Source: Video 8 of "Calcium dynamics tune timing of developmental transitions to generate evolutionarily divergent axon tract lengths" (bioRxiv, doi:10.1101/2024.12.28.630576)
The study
The authors grow human and mouse brain organoids from embryonic stem cells, cut them into slices, and compare axon tract development and calcium activity between the species. They also test drugs that act on L-type voltage-gated calcium channels.

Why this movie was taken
It is the before-treatment recording of a human brain organoid slice (day 96) in a drug and wash-out experiment. Companion movies film slices after 1 h in 10 µM nimodipine, an L-type calcium channel blocker, and 3 h after wash-out. No drug is present here. Cells express the calcium sensor GCaMP7f, delivered by AAV with a synapsin (neuronal) promoter and brighter when calcium rises. There is one panel. The colours appear to be an intensity scale (dark blue low, red to yellow high), but no key is given. The methods describe live calcium imaging as single-plane spinning disk at 1 frame per second; the printed clock runs from 0 to 300 s (301 frames). Scale bar 50 µm. The identification rests on the file's caption; no treatment is printed in the frames.

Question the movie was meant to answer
What calcium activity, if any, is seen in the slice before the drug is added, and where and when?

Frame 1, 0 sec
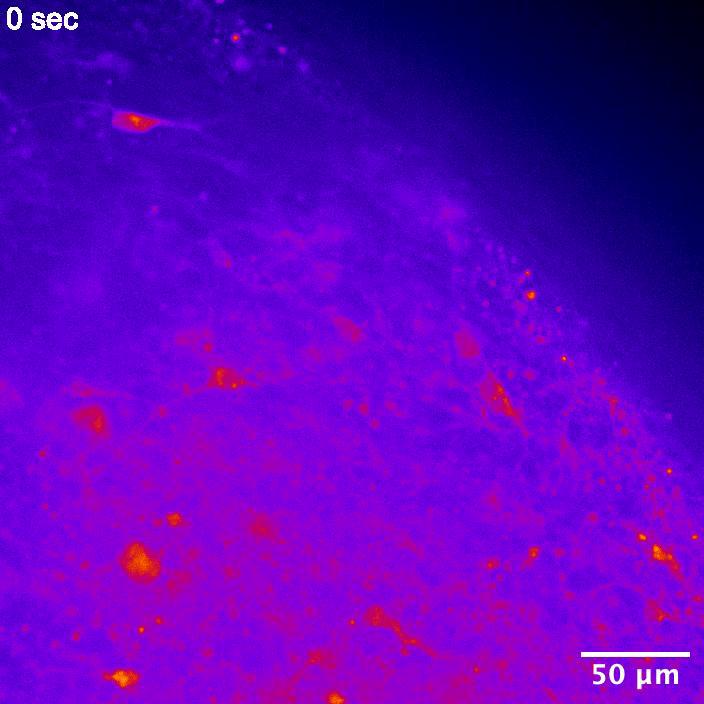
The tissue is a slice of human brain organoid, its outer edge curving past cell-free medium, with neurons sitting in a dense mesh of axons and dendrites. GCaMP7f, driven by the synapsin promoter, reports calcium mainly in neurons. When a neuron fires, depolarization opens voltage-gated calcium channels, including L-type channels in the soma and dendrites; calcium enters within milliseconds, then pumps and buffers clear it over roughly a second or more. Synapses can spread firing between cells, so a connected network may light up together. This drug-free recording sets the baseline against which L-type block by nimodipine, and its wash-out, will be judged.

At this moment no widespread calcium rise is evident: a scattered minority of somata stand out above a dim, diffuse neuropil. One spindle-shaped neuron near the edge extends thin processes from both ends, and another deeper in the slice has a thick tapering process, so at least some cells have neuronal polarity. Their brightness could mean raised calcium or simply more sensor, since AAV expression varies from cell to cell; one frame cannot separate these. The small intense spots, many along the margin, are probably cell fragments, sensor aggregates or autofluorescent granules. Only change over time will reveal activity.

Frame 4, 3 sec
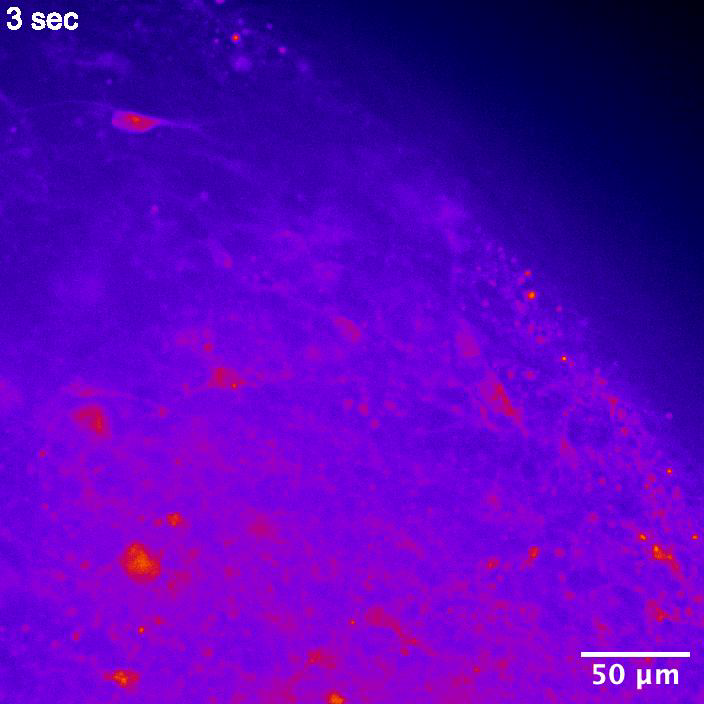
Some neurons are clearing calcium as the recording opens, while the tissue as a whole dims slightly. Within three seconds the neuron with the thick tapering process loses about a third of its signal, and a polygonal mid-slice soma, the spindle neuron and a soma deep in the slice also fall. Pumps and exchangers clearing calcium after earlier firing would produce this. The large bright soma deep in the slice and the small intense spots barely change, which supports the spots being inert granules or debris. No cell lights up.

The neuropil falls only about 5%. The companion recording in nimodipine opens with a similar fall in every soma, without any transients, so this general dimming is probably an effect of starting illumination on the sensor. The steeper falls in selected neurons are more than that. Their shared timing could be the tail of a joint burst, or cells that had each fired shortly before. A later rise in the same cells would confirm that they had cleared calcium.

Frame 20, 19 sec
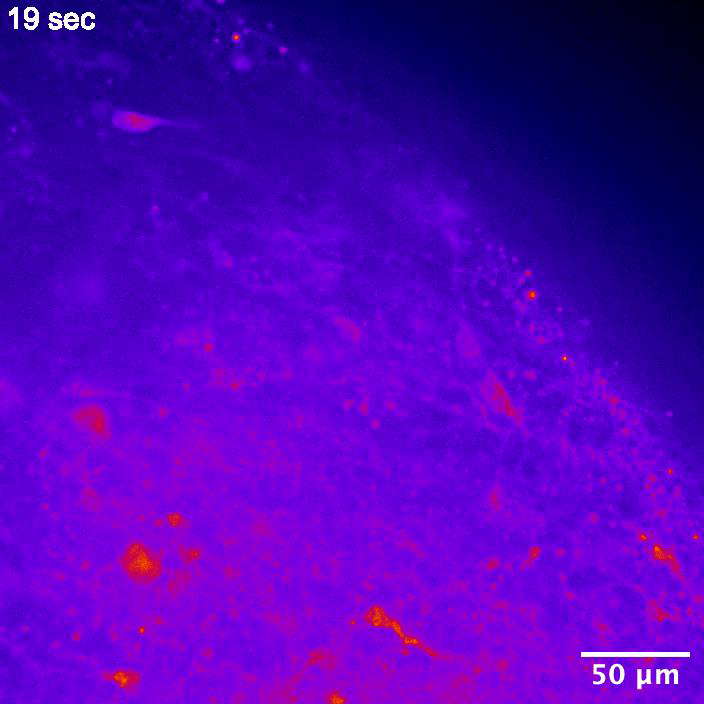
Individual neurons now fire one after another rather than together. By 8 s a small soma near the slice edge brightens along with the thin process rising from it. By 11 s the neuron with the thick tapering process flares in both soma and process, and by 12–14 s a small cell beside the large bright soma follows. Calcium rising in soma and process together fits depolarization of the whole cell. Each signal fades over several seconds, and the tapering neuron is still raised at 19 s. In other neurons jGCaMP7f signals can halve in about 0.3 s [PMC10060165], so bursts, prolonged depolarization or slow calcium clearance are likely here; L-type channels may contribute, but this recording cannot show it.

Two cells that were fading at the start reload: the spindle neuron rises again at 12 s, and the soma in the far corner deep in the slice at about 5 and 13 s. Their dimming was therefore mainly calcium clearance. The polygonal soma sinks almost to background. The active cells lie tens of micrometres apart and most neighbours stay quiet, so no network-wide event appears.

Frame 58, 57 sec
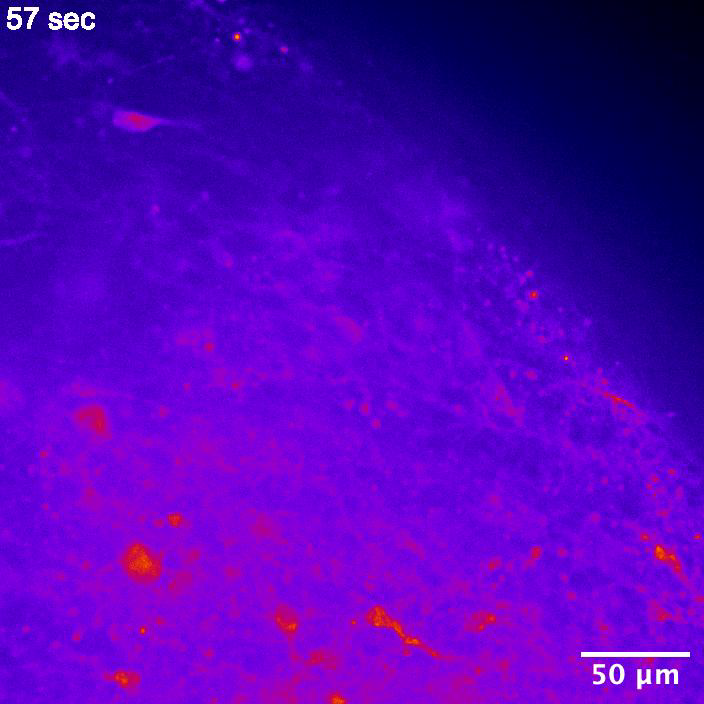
Individual neurons keep firing repeatedly on their own schedules, without recruiting the whole slice. The tapering neuron, partly recovered at 19 s, brightens again in soma and process by 25 s, sinks by 44 s and is up again by 51 s. These recoveries show that it clears its calcium and can reload, so bleaching cannot explain its dips. The small cell beside the large bright soma flares again, strongest near 38 s while the tapering neuron is falling. A mid-slice soma rises briefly at 32 s, and another small soma at 38 s.

Duration differs between cells: one soma near the tapering neuron stays raised from 32 s onward, suggesting sustained depolarization or repeated bursts, with L-type entry a possible contributor. Another soma on its other side joins by 51 s. By 57 s a thin process at the margin lights up without an obvious soma, probably an axon or dendrite whose cell body lies out of plane. Synaptic links between these cells remain possible but are not shown.

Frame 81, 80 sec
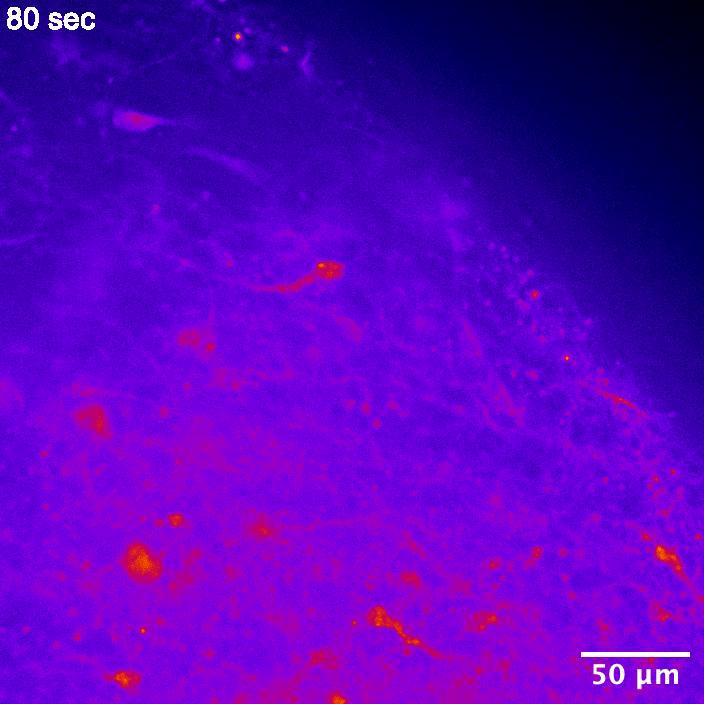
Several previously quiet neurons now fire, and a few near the slice edge briefly overlap. A neuron with a long curved process, indistinguishable from neuropil at 57 s, lights up in soma and process by 61 s, fades by 68 s, recovers by 72 s and is up again at 80 s after a shallow dip. Such repetition suggests bursts separated by calcium clearance.

At 72 s an elongated neuron beside the spindle neuron flares along its fine, arching processes, then largely fades by 80 s. The spindle neuron rises one second earlier, at 71 s, but it has been firing every 7–15 s since the start, so this overlap is weak evidence for shared synaptic drive.

Deeper, the tapering neuron bursts at 58 and 68 s, and the small soma about 20 µm from it fires a second single event at 74 s, fading over about 10 s. A neighbouring soma raised at 57 s goes quiet. By 80 s another mid-slice soma has risen along with a thin process. Activity thus spreads across more cells without a slice-wide event.

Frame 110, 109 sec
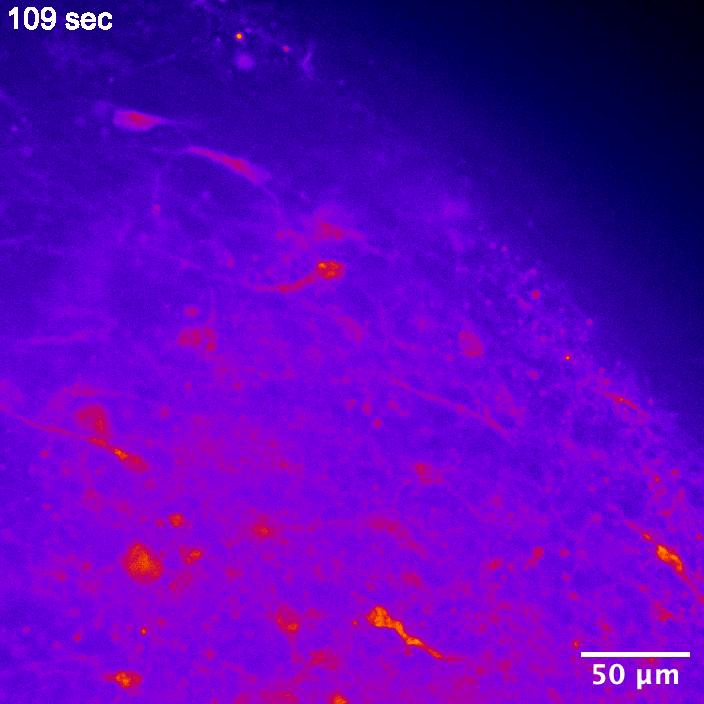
The two deep neurons now show recurring calcium cycles at different times. The tapering neuron dims by 85 s, fires at 90–91 s, sinks by 104 s and fires again at 105 s. The small cell beside the large bright soma starts at 81 s, reloads at 85 and 98 s, and is low at 94 and 109 s. Intrinsic burst-and-recovery cycles of similar length could produce this; inhibitory coupling is possible, but a few cycles cannot show it.

A mid-slice soma about 70 µm from the tapering neuron, silent until now, fires its first burst at 105 s, in the same second as that neuron. Shared input or a direct connection could do this, as could chance.

More neurons are active at once. A neuron next to a larger soma, first raised at 81 s, returns at 101 s and lights up along a long process. The elongated neuron brightens repeatedly, and a soma nearer the margin appears. The curved-process neuron stays raised by reloading at 88, 98 and 106 s, before each transient has cleared, so closely spaced bursts explain its plateau better than one steady depolarization.

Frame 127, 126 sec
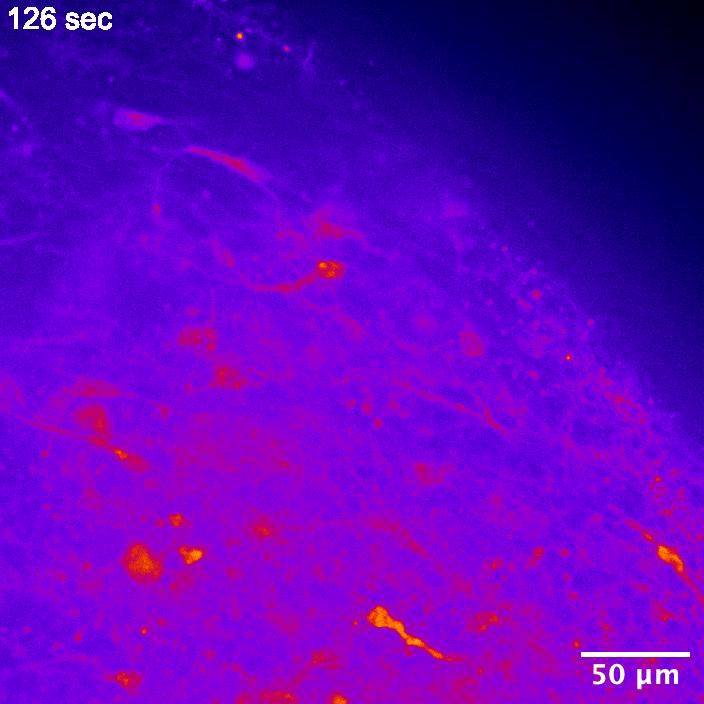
The two deep neurons now overlap because both keep reloading before they clear. The tapering neuron dips slightly and jumps at 113, 120 and about 126 s. The small cell beside the large bright soma is low at 112 s, jumps at 113 s in the same second as the tapering neuron, and stays raised to 126 s. That breaks the opposite-phase pattern, so independent rhythms of differing length now look likelier than inhibitory coupling. Stacked bursts, each adding calcium before the last is removed, explain the plateaus.

The mid-slice soma about 70 µm from the tapering neuron flares in soma and process at 114 s, one second after it, and fades over more than 10 s. This is its second near-coincidence with that neuron, after 105 s, so a functional link is worth following. It does not follow the burst at 120 s.

The polygonal soma joins by 112 s and stays raised. The neuron beside the larger soma loses its process signal by 118 s, then fires at 123 s along a long neurite. The elongated neuron fires at 120 and 126 s while the spindle neuron fades without reloading, so that pair is not in step. No slice-wide event occurs.

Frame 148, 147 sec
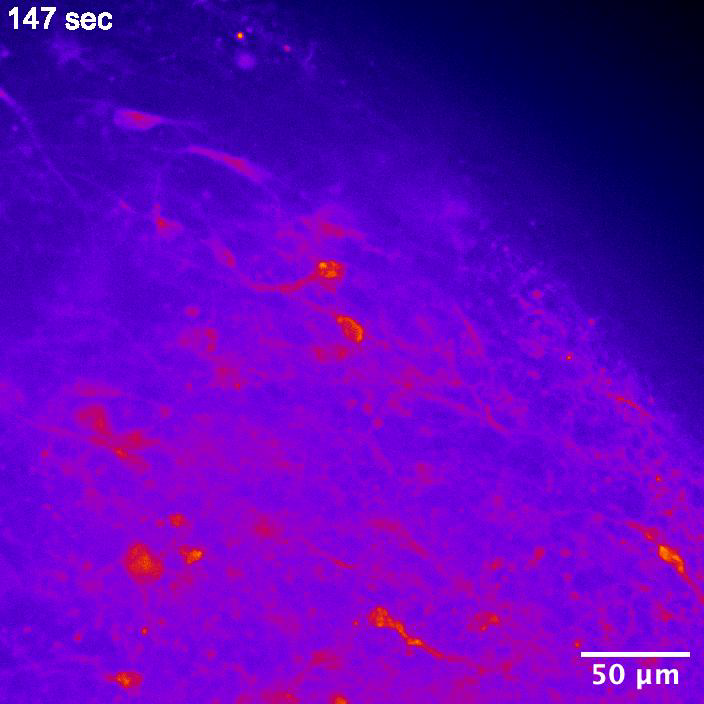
Single neurons keep firing on separate schedules, and cells not noted before join in. A soma just below the curved-process neuron fires for the first time at 127 s, sinks by 136 s, then reloads at 138 and 147 s and stays high, suggesting repeated bursts. Near the tapering neuron, the small soma about 20 µm away flares at 132–133 s and fades over about 10 s. The mid-slice soma about 70 µm away fires at 134 s while the tapering neuron is only falling, so it can fire without that neuron.

The tapering neuron ends its plateau, dipping to 141 s and jumping at 142 s. The small cell beside the large bright soma reloads in the same second, but a single match between two often-active cells is weak evidence of a link.

The spindle neuron, faded to its low, jumps at 138 s, and its elongated neighbour reloads in that same second, so occasional shared drive to this pair remains possible. At 147 s a small soma and a long thin neurite light up near the edge, without slice-wide recruitment.

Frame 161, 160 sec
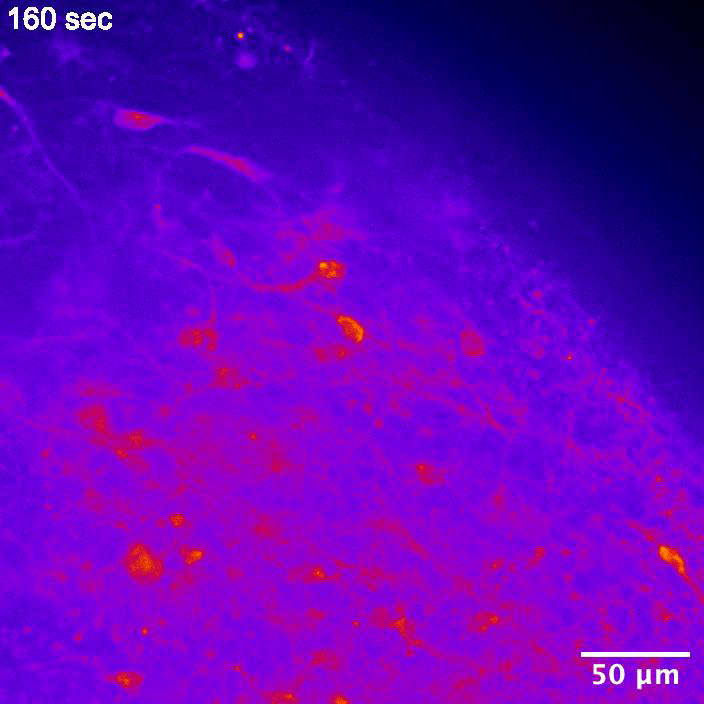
Short bursts now pass through cells that were dim at 147 s, and several separated neurons then rise almost together. The mid-slice soma about 70 µm from the tapering neuron flares at 153 s with a fine process, followed by a deeper soma and a smaller one by 156 s. All three weaken over the next few seconds as calcium clears. The order could reflect synaptic relay, but independent firing fits too.

Between 158 and 160 s, two mid-slice somata, a thin process beside them, another soma toward the margin and the spindle neuron brighten. This is the closest grouping in recent notes, so shared input gains some support, but many cells do not join and it is a single instance.

The tapering neuron fades to 153 s, rises slightly at 154 s, one second after the mid-slice soma, and sinks again. The small cell beside the large bright soma stays raised. The curved-process neuron and the soma below it also hold high calcium, consistent with repeated firing.

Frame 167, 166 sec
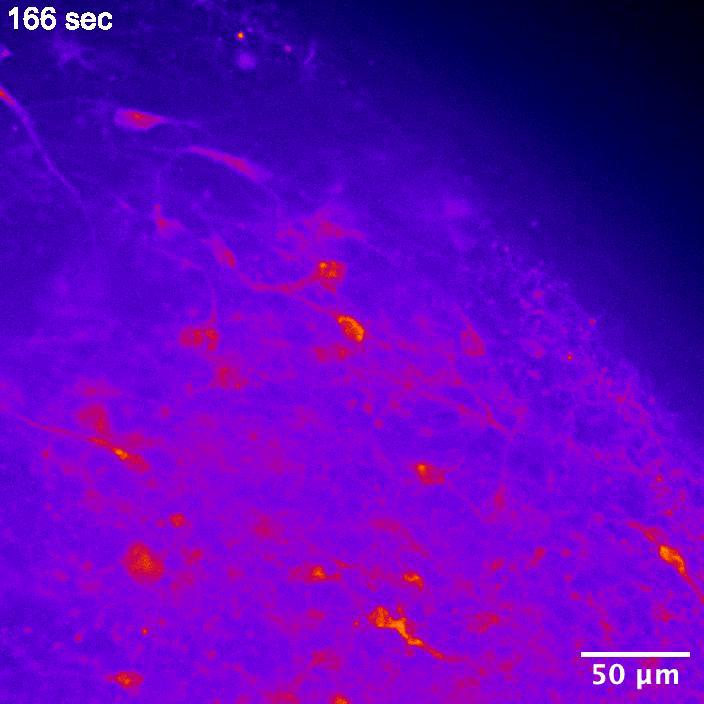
The tapering neuron fires a new burst: calcium is low at 162 s, then jumps in both soma and process by 163 s and stays high to 166 s. Such a fast rise across the whole cell fits a volley of action potentials opening voltage-gated channels, while the slower decline reflects clearance or continued firing. The mid-slice soma about 70 µm away starts to rise one second earlier, at 162 s, so here it cannot have been driven by this burst; common input or the reverse direction is possible.

The small cell beside the large bright soma is ending its long plateau, already fading at 161–162 s. Because its fall starts before the tapering neuron fires, that burst cannot have triggered it, which further weakens the inhibitory-coupling idea.

Other cells follow in steps. A deeper soma that had faded rebounds at 165 s, and a small neuron near the elongated cell brightens. By 166 s a soma about 20 µm from the tapering neuron and a distant neuron with a long neurite light up. These delays of seconds far exceed a single synaptic relay; multi-step recruitment or independent firing remains possible. Much of the 160 s group has meanwhile faded, with no slice-wide event.

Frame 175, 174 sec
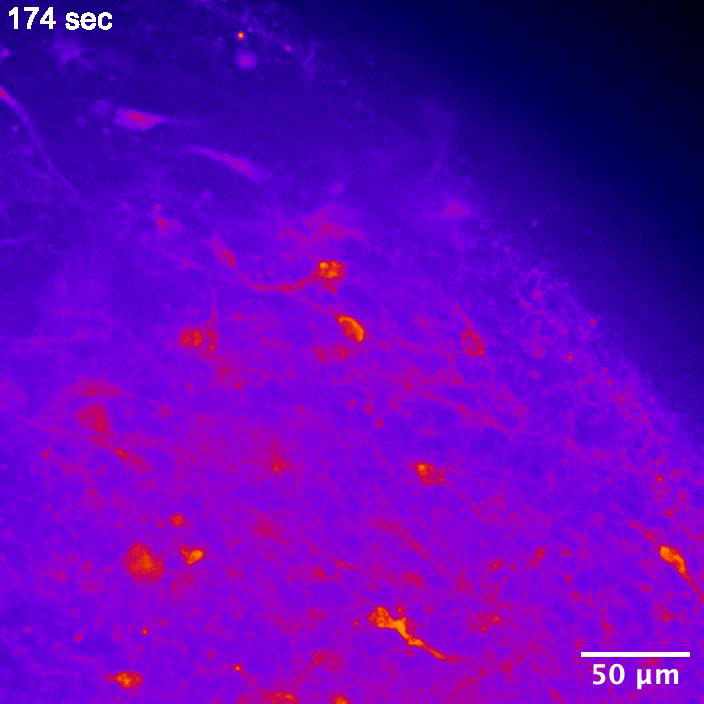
The tapering neuron completes another burst-and-clearance cycle. Calcium in its soma and process sinks gradually from 167 to 173 s, then jumps within about a second at 174 s. The mid-slice soma roughly 70 µm away follows nearly the same course, fading to 173 s and rebounding at 174 s. Rises within a second of each other also occurred at 105, 113–114 and 162–163 s, so repeated coincidence now favours shared input or a connection over chance. The order varies and 1 s sampling is coarse, so which cell leads, if either, is unknown.

The small cell beside the large bright soma fires abruptly at 171 s, while the tapering neuron is still falling, and stays high through the latter's rebound, as expected if their rhythms are independent. Two small somata near the tapering neuron instead fade without recovering, as does the neuron with the long neurite, so its burst was brief. By 173 s a small, previously dim cell deep in the slice lights up with a thin process. The curved-process neuron and the soma below it remain high, and recruitment stays partial.

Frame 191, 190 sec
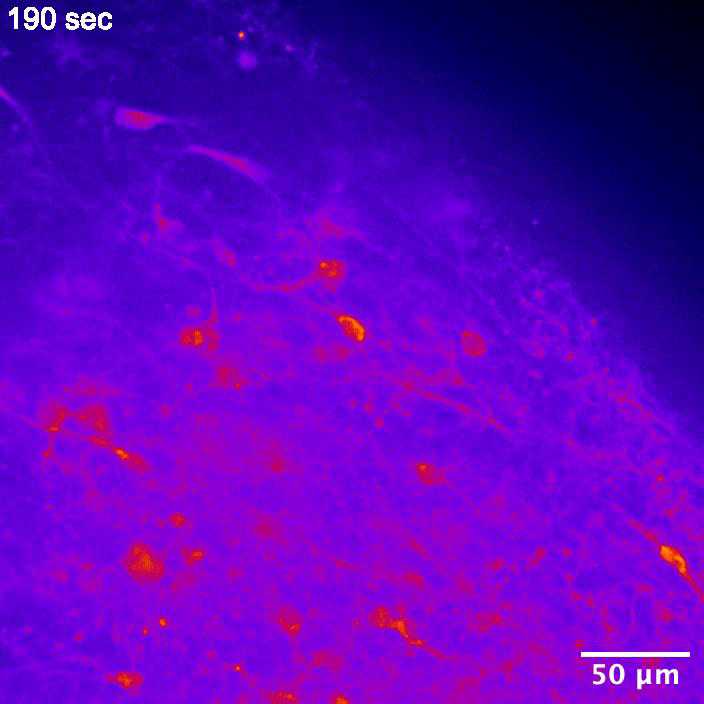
Several deep neurons start new bursts within about three seconds, the tightest cluster so far. The tapering neuron loses calcium until 180 s and fires at 181–182 s. The small cell beside the large bright soma and the polygonal soma rise at 182 s. The mid-slice soma about 70 µm away, still falling at 182 s, jumps at 183 s together with the small soma about 20 µm from the tapering neuron; the soma about 40 µm away, silent for over a minute, jumps at 184 s. The curved-process neuron also reloads at 183 s. This staggered order could be multi-step synaptic recruitment, but with many cells now firing often, a chance cluster of this size is not excluded, and most of the slice does not join.

They do not clear together. The near soma decays within about 10 s, the 40 µm soma keeps reloading every 3–5 s, and the tapering neuron falls gradually through 190 s. Beside the larger soma, another neuron, silent before, lights up at 180 s with a short branching process.

Farther off, a long thin neurite flares at 177 s, quiets, and is bright again by 187 s.

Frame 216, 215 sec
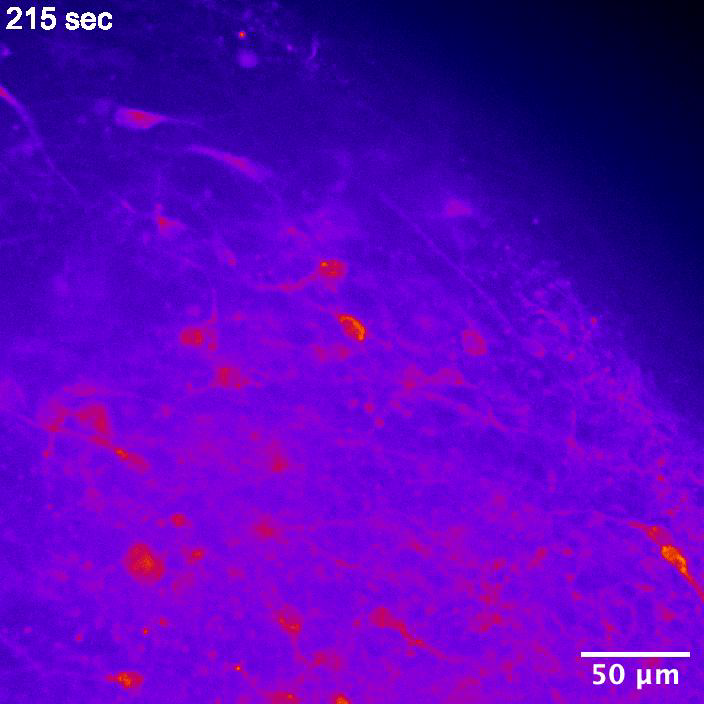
The tapering neuron runs two bursts without its mid-slice partner. Calcium in the tapering cell is low at 193 s, jumps at 194–195 s, reloads at 201 s, then falls steadily to its dimmest near 215 s. The mid-slice soma about 70 µm away sinks from 190 s to near background and does not rise at either burst, so any link between them is intermittent.

The small cell beside the large bright soma fires at 193 and 204 s. The first comes one to two seconds before the tapering cell, the second three seconds after its reload, so the two are neither locked in step nor in opposite phase. The soma about 40 µm from the tapering neuron keeps reloading every few seconds through the whole interval, the most sustained burst train near it.

A long mid-slice neurite flares at 207 s and fades. By 215 s, with both deep neurons quiet, a soma near the edge and a straight thin neurite stand out. The neurite emerges gradually while marginal granules fade, so the focal plane is probably drifting through the slice, and such faint structures need not be firing. The neuropil is slightly dimmer, from less summed activity, bleaching or the focus change.

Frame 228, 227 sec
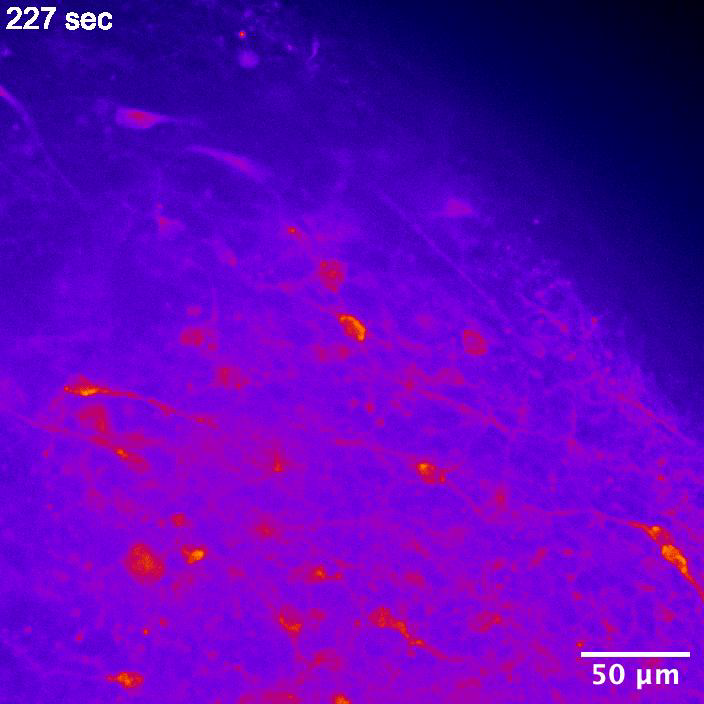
The deep neurons fire again after their quiet spell, in staggered order. The mid-slice soma about 70 µm from the tapering neuron jumps at 216 s and the small cell beside the large bright soma at 217 s, while the tapering neuron is still dim. The tapering neuron jumps at 219 s in soma and process, then clears slowly to 227 s. The mid-slice soma fades over several seconds and fires again at 227 s as the tapering cell falls. Here the mid-slice soma leads, so the tapering neuron is not simply driving it.

The soma about 20 µm from the tapering neuron brightens at 220–221 s, a delay of one to two seconds, much as after the burst at 181–182 s. The soma about 40 µm away only continues its train of reloads, at 223 s among others, so it is not evidence of recruitment.

At 225 s a neuron on the other side of the larger soma, silent until now, fires strongly along a long neurite. The neuron that fired earlier beside that soma reloads a second before. Meanwhile the curved-process neuron loses calcium without reloading, most clearly in its process.

